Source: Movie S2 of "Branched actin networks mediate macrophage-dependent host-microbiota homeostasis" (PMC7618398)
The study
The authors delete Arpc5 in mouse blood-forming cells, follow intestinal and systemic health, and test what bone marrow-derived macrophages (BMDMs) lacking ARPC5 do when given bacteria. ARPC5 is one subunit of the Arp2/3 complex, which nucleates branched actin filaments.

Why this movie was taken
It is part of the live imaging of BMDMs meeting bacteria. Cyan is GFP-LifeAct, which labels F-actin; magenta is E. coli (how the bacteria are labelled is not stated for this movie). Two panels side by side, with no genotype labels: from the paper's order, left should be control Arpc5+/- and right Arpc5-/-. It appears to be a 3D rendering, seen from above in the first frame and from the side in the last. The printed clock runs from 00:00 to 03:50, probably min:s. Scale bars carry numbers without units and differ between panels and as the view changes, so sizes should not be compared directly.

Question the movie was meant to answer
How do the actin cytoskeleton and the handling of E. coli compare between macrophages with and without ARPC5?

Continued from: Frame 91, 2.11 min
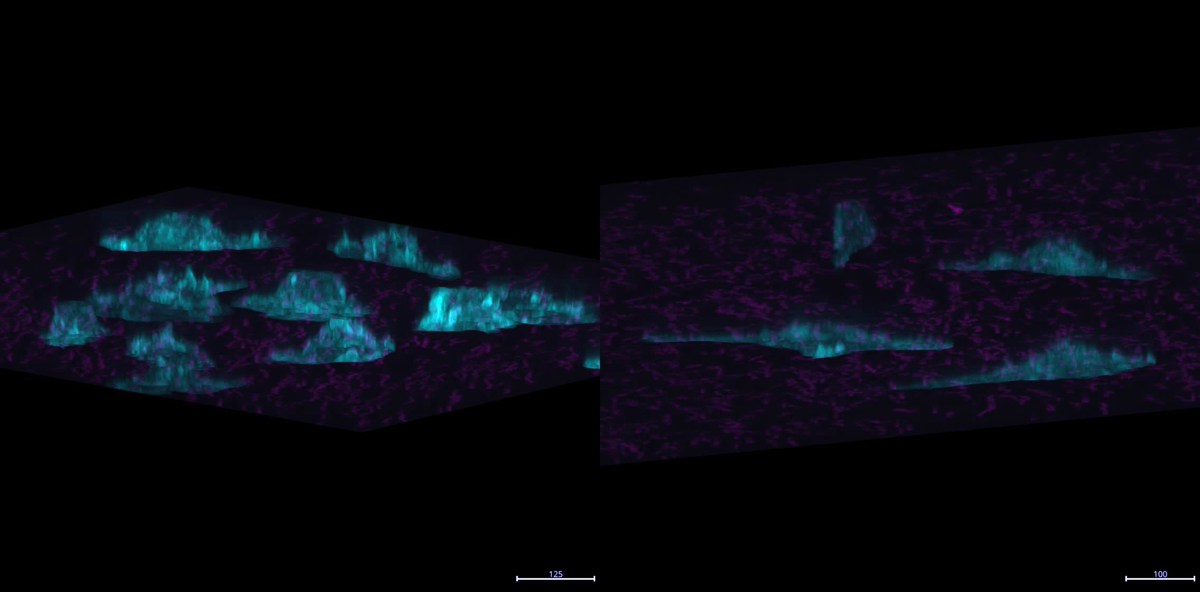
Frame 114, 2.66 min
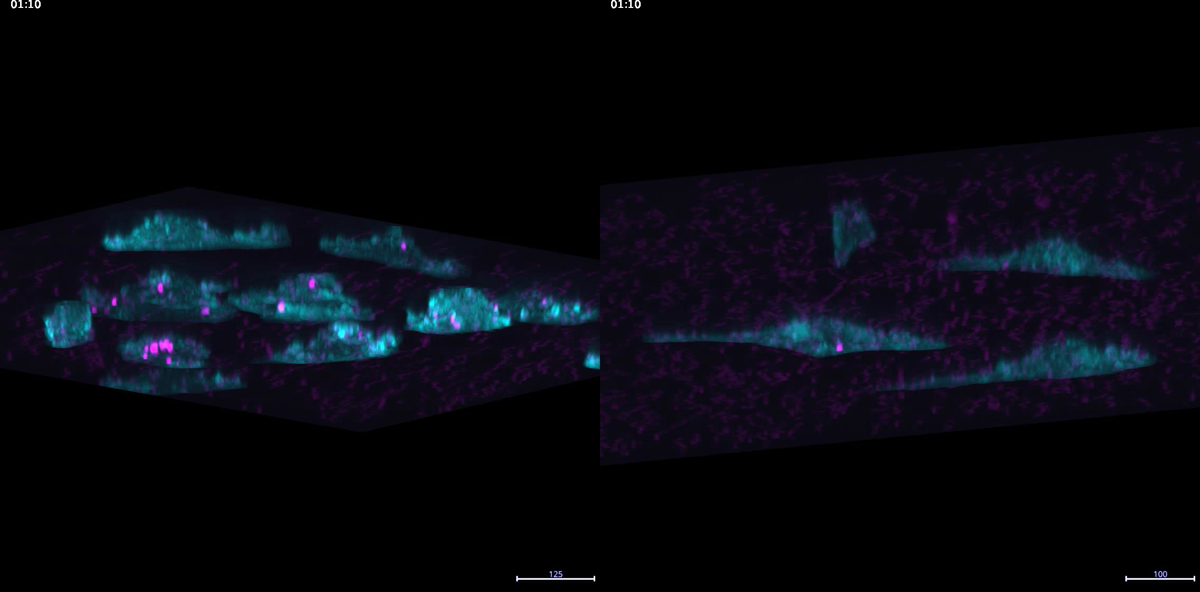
The side view replays the encounter from the start, with the clock running from 00:09 to 01:10, so bacterial capture can now be followed in depth. In the presumed control cells, E. coli signals brighten in place at several heights: a front cell goes from one spot at 00:22 to a tight cluster by 01:10, and a central cell gains one near its crest and one near its base. Bacteria lodged within the cell's thickness favour phagosomes over surface sticking, though overlap in projection remains possible.

Tall F-actin peaks on the clustered cell and a rear cell subside as or before signals appear, consistent with ruffles or cups collapsing. Another front cell keeps bright knobs without obvious capture.

The presumed ARPC5-null spindles keep low, smooth profiles; only the flank-bulge cell gains one spot, low in its body, and it becomes as bright as those in controls. A bacterium-like spot outside the null cells offers a useful contrast: it stays in nearly the same place for the whole interval at about a third of the captured brightness and does not brighten. Staying still is therefore not enough to make a spot bright, which favours a change after capture, such as acidification.

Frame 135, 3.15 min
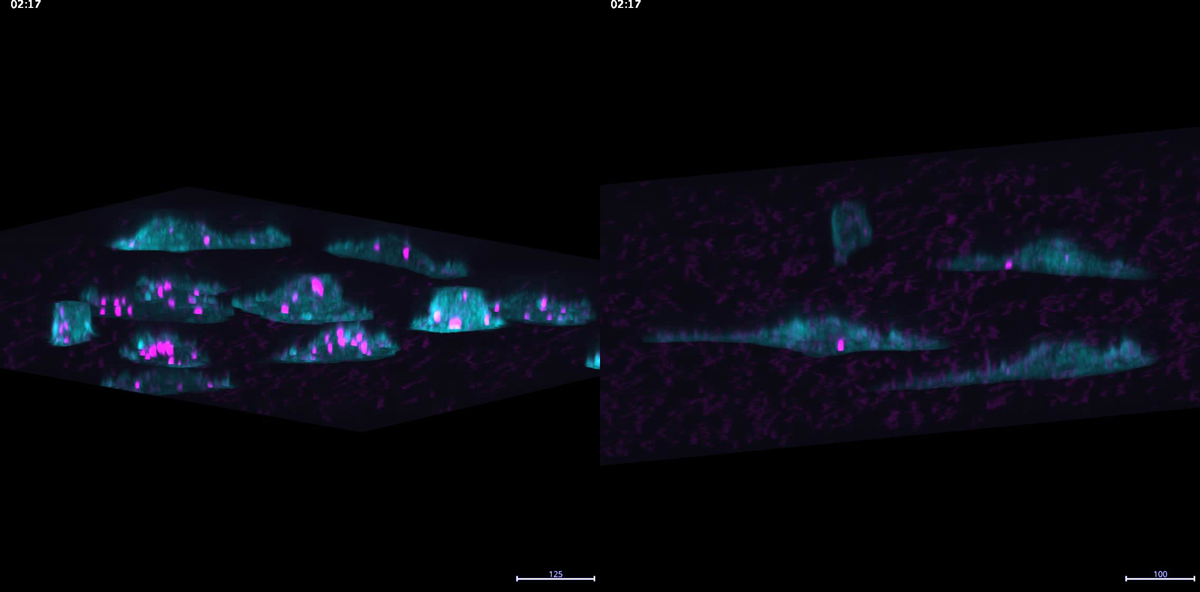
The presumed control macrophages probably turn dorsal actin protrusions into bacterial capture, and the side view shows where this happens. The front cell with bright knobs, which had no obvious capture at 01:10, is probably the tall cell of the top view. From 01:20, E. coli signals appear among its knobs. Between 01:32 and 02:04, intense F-actin foci overlap bacterial signal, and by 02:17 the knobs have subsided, leaving about eight bright bacteria resolvable in profile, mostly in the cell's upper half. This order fits ruffles or cups enclosing bacteria and then disassembling their actin, although overlap in projection remains possible.

Capture is not only dorsal: the small, brightly LifeAct-labelled flat-topped cell accumulates bacteria near its base, while the large central round cell's crest cluster grows. Spots stay at their own heights, so I see no clear inward transport.

Among the presumed ARPC5-null spindles, one gains a spot at its narrow neck, brightening steadily through this interval to nearly the level of captured bacteria in controls, and the flank-bulge cell keeps its single one. Without tall protrusions, they probably depend on rare low-lying contacts.

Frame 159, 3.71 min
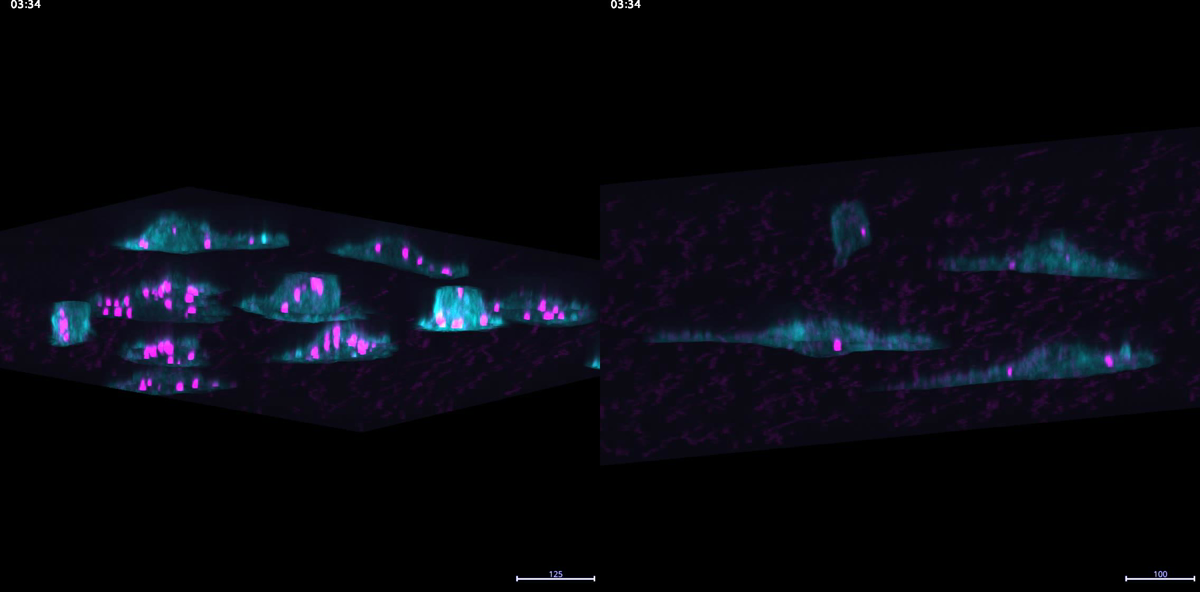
The presumed control macrophages continue capturing E. coli, now mainly in their low, thin regions, so tall dorsal protrusions are not required for every capture. The thin frontmost cell goes from faint spots to about four bright ones between 02:43 and 03:08, and the elongated rear cell gains two along its thin end. Already loaded cells mostly hold their bacteria in place.

In the tall cell, the compact F-actin flare at about 03:08 lies low in the profile, beneath the bacterial cluster, and is largely gone by 03:34. That makes a dorsal ruffle unlikely for this focus. As a faint E. coli signal was seen from above where it had been, a ventral or lateral cup around a newly caught bacterium fits best, with an actin burst on an older phagosome less likely.

Among the presumed ARPC5-null spindles, the long cell's two spots brighten gradually from about 02:30, one on its process and one within its thicker end, beside a small F-actin focus. Some local actin assembly and probably slow, inefficient uptake therefore persist. The narrow-neck spot drops abruptly at about 02:46 and later begins to recover, through release and recontact or altered label signal.

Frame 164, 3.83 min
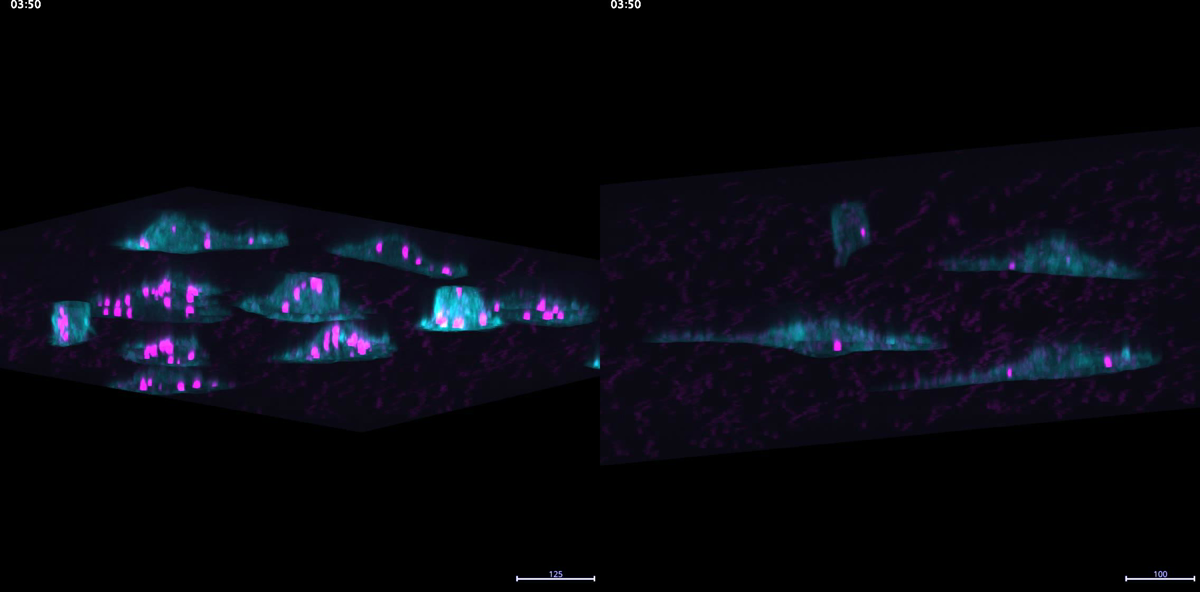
By the end, uptake has slowed and the presumed control macrophages are mainly holding captured E. coli. Their clusters keep nearly the same number, height and arrangement, while the dim bacteria outside change position between frames. Captured bacteria are therefore immobilised, as expected in phagosomes, and show no clear digestion or transport over 16 s, if the clock reads min:s.

Local actin is still present or turning over in both populations. An F-actin focus on a rear control cell's thin extension fades. Among the presumed ARPC5-null cells, the focus beside the long cell's bacterium persists, narrowed, while one on the flank-bulge cell's process flares again after an earlier peak at about 02:46. Losing ARPC5 thus appears not to abolish rapid, small-scale actin remodelling. What these cells lack is broad, tall protrusion, probably because branched assembly is weakened.

They finish with one or two bacteria each, against several in most controls. With so few cells and enclosure unproven, this supports inefficient capture but does not measure killing.

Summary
Macrophages capture bacteria by building branched actin into ruffles and cups, which normally disassemble after closure. At 00:00 the presumed control cells are mostly broad and ruffled, whereas the presumed ARPC5-null cells are thin spindles; both contain F-actin among plentiful E. coli. By 01:10, bright bacteria cluster in some controls. Across 68 control capture sites, LifeAct peaks about 50 s before the E. coli signal turns bright and has mostly subsided by then, as expected if cups closed and shed their actin. The tall cell shows this best: knobs overlap bacterial signals from about 01:32 and subside by 02:17. By 03:34 nearly every control holds several bacteria, more than a dozen in two. After 03:56 the sequence runs backward while the view tilts, so spots that vanish there are not lost. The side replay places bacteria at several heights, including thin regions; uptake is likely but enclosure unproven. The null cells keep spindle outlines and low, smooth humps, gaining one or two bacteria each, mostly after 01:30. No digestion is visible.

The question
The movie answers this partly. A companion movie labelled Arpc5+/- and Arpc5-/- shows the same ruffled and spindle shapes, supporting left as control and right as null. ARPC5 loss then gives narrow cells without broad lamellae or tall dorsal protrusions, although small F-actin foci still form and fade. At 03:49, 84 bright bacteria lie on about thirteen control cells and five on four null cells, despite bacteria around both. Per projected area the null cells hold about fourfold fewer, if both scale bars share a unit, so smaller size alone does not explain it. This fits weakened branched assembly limiting engulfment; Arp2/3-deficient cells are reported to fail to form complement-driven phagocytic cups (PMC13076747). Four null cells and no membrane or lysosome marker leave frequency, enclosure and cause open. Killing is not tested.

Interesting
1. E. coli brighten in place over about 40 s, after local actin has passed its peak. Phagosome acidification is the likeliest cause, at moderate confidence. Immobilisation alone fits poorly: a nearly stationary spot outside the null cells stays dim, and in the companion movie a bacterium stuck to a null cell does not brighten, while an engulfed one does. Bafilomycin and an outside-only antibody, after confirming the dye and clock units, would test this.

2. A compact F-actin focus flares low in the tall control cell at 03:05 to 03:18, and an E. coli signal emerges in its place by 03:49. A late cup on a new bacterium fits better than actin reassembling on an old phagosome; it is one event. Faster imaging with a membrane marker and acute CK-666 would test this.

3. One null cell fades a small F-actin focus as a bacterium there brightens, like controls, but the null neck spot brightens without a focus, drops abruptly at 02:46 and recovers in place. Remnant cups built by ARPC5L-containing Arp2/3 or formins, and unstable capture, are possible; the sources are speculative. ARPC5L knockdown, formin inhibition and ARPC5 re-expression could distinguish these.

